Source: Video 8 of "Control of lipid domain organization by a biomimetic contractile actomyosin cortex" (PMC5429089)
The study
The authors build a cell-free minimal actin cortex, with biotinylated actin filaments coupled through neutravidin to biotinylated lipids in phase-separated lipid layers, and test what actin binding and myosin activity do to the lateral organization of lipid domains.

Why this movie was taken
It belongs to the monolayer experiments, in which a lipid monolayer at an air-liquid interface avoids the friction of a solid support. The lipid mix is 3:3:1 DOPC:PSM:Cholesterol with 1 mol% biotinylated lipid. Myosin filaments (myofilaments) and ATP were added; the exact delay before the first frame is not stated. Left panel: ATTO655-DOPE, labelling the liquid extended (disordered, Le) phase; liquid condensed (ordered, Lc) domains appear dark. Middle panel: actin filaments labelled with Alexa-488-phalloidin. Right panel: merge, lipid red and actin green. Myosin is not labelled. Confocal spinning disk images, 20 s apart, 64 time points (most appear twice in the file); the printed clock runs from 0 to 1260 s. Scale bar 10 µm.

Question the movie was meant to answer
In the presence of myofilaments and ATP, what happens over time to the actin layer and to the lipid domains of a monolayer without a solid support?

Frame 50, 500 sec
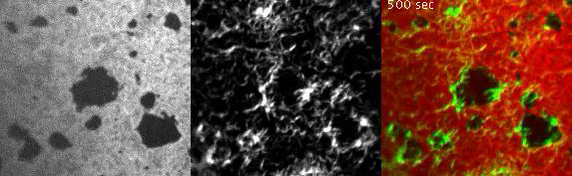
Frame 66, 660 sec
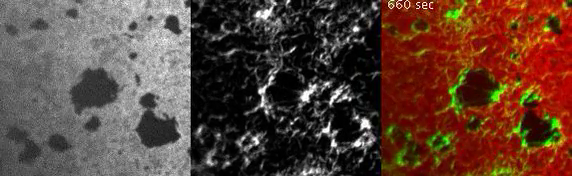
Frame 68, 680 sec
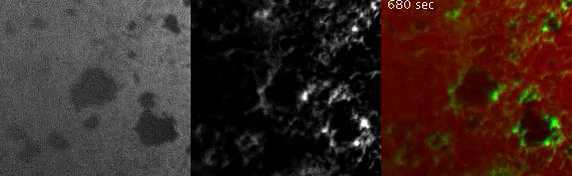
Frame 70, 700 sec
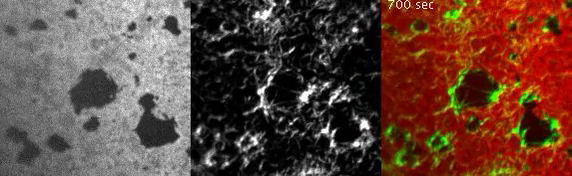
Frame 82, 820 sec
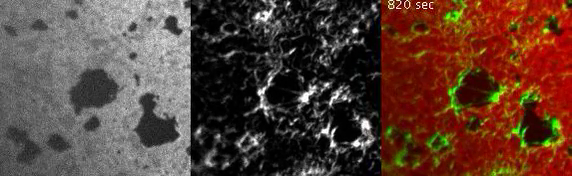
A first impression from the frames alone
Actin-free lobes bulge from ordered domains where the actin rim is missing, like two-dimensional blebs. Between about 520 and 700 s, three Lc domains gain or expose a rounded lobe almost free of actin, while actin is dense elsewhere on the same domain. The 4 µm domain stretches at constant area, so its lobe is displaced ordered phase and not growth. Pulling by local filaments does not easily explain a bulge where no filaments are seen. One inference is that contracting rim actin squeezes a nearly incompressible two-dimensional fluid, which escapes at the weakest part of its boundary, as cytoplasm does in a bleb. Line tension then keeps the lobe round.

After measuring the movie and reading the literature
Two lipid domains bulge where actin is missing
In a cell-free actin-myosin layer on a lipid film, 2 of 7 ordered lipid patches pushed out most where their edge carried almost no visible actin, but the other 5 did not, and the direct test of the idea that patches are squeezed out like blebs came out against it.

The tests against the idea come first. If contracting rim actin squeezed the domains, actin-bright edges should move in; in the two best cases the brightest fifth of the rim did not retreat (+0.32 and +0.38 px). If edges generally escaped where actin is missing, most domains should show it; 2 of 7 have their largest advance at the lowest 5% of rim actin and 5 of 7 do not. Correlations between edge movement and rim actin are mixed and not significant, and the central domain goes the other way. Cutting the rim actin locally, the decisive test, cannot be done on a movie.

What is seen is narrower. The large lower domain sends a rounded peak about 1 µm toward its small neighbour, against the drift of nearby actin, and fuses with it. The 4 µm domain extends a blunt lobe about 1.1 µm beyond the drift of nearby actin. Both tips carry the least actin on their outline, and correcting for dimmer actin near the border does not change this. Areas stay constant within about 10%, which is expected under any mechanism.

Three details of the first reading are wrong. The motion starts near 300-440 s, not 520 s. The small domain's near side was retreating in the stated window. The gap before the large domain's peak still held actin during most of the advance and emptied at about 560 s, so a missing rim did not come first there.

Outward peaks at very low actin were commoner than chance over all windows (7 of 38, 2.2 expected, p=0.012), but these repeat the same lobes, and one window alone gives 2 of 16 (p=0.22). In the bilayer of Video 5, where actin binds the ordered phase, edges move toward actin, so the measurement detects a relation where one exists.

Cause is untested: myosin, pressure and lipid flow were not recorded. A loose account, contraction displacing the ordered phase at constant area, fits best (about 40%); blebbing is about 15%.

The paper shows both events, arrowed in Fig. 4C, as stretching and fusion, and assigns deformation to actin sites. What is left as new is only the actin-poor position of two tips in one field. Other monolayer panels are split: Fig. 4D compatible, Fig. 4B opposite. The nearest mechanism paper I opened, PMC12139798, concerns liposome blebs.

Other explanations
(a) Two-dimensional bleb: contracting rim actin squeezes the domain (about 15%). For: constant area, actin-poor tips. Against: the four results just listed.

(b) Pulling by actin, the paper's account (about 20% for these lobes). For: pointed corner beside the cluster at rank 0.92; Video 5 edges go toward actin; Fig. 4B bulge has bright actin. Against: tip actin raw 2-5 and no filament seen across the gap at 560 s. Filaments below the display's black level or out of focus are not excluded; actin was still in the large domain's gap during part of its advance.

(c) Film-scale convergence and flow (about 20%). For: upper domains drift 14-18 px down, lower ones about 4-6 px. Against: both lobes move relative to adjacent actin. Lipid flow was not measurable.

(d) Other, including attraction between facing domains or imaging artefact (about 5%). Attraction does not explain the 4 µm lobe, which faces no domain; the border correction leaves its rank at 0.02.

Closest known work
Nearest: PMC5429089 (source, opened). Same lobes, arrowed as stretching and approach to fusion in Fig. 4C. Left as new: only the measurement that in 2 of 7 domains the tip carries the least rim actin, which sits uneasily with 'deformed locally at actin filament sites'.

PMC12139798 (opened, passages): liposome blebs by cortex detachment or rupture under pressure. Same logic as the reader's idea; three-dimensional, membrane-enclosed, pressure modelled.

PMC12499385 (opened, passages): actin networks prevent coalescence of lipid domains on vesicles; no lobes in the passages read.

PMC8986108 and PMC9337749 (abstracts only): monolayer domain shapes without actin; blebs in cells. Köster et al. 2016, cited by the source, did not come up in the search and was not read.

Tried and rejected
Fixed threshold (replaced by half-level per frame). Edge displacement against rim actin in centroid, laboratory and network frames: no general law; laboratory-frame values reflect drift. Retreat of actin-bright rim, the direct squeezing prediction: not found in either domain. Earlier empty gap as cause for the large domain: rejected. Third lobe in the stated window: rejected. Border dimming as the cause of the 4 µm result: rejected. Controls: Video 5 gives a positive relation; a synthetic 3 px lobe at the actin minimum brings mean rank to 0.14 against 0.46 observed for 200-540 s, so a universal rule would have been seen. Peak enrichment was devised after seeing the data. My first draft put squeezing-like displacement at 50% and the novel case at 0.27; lowered after a check.

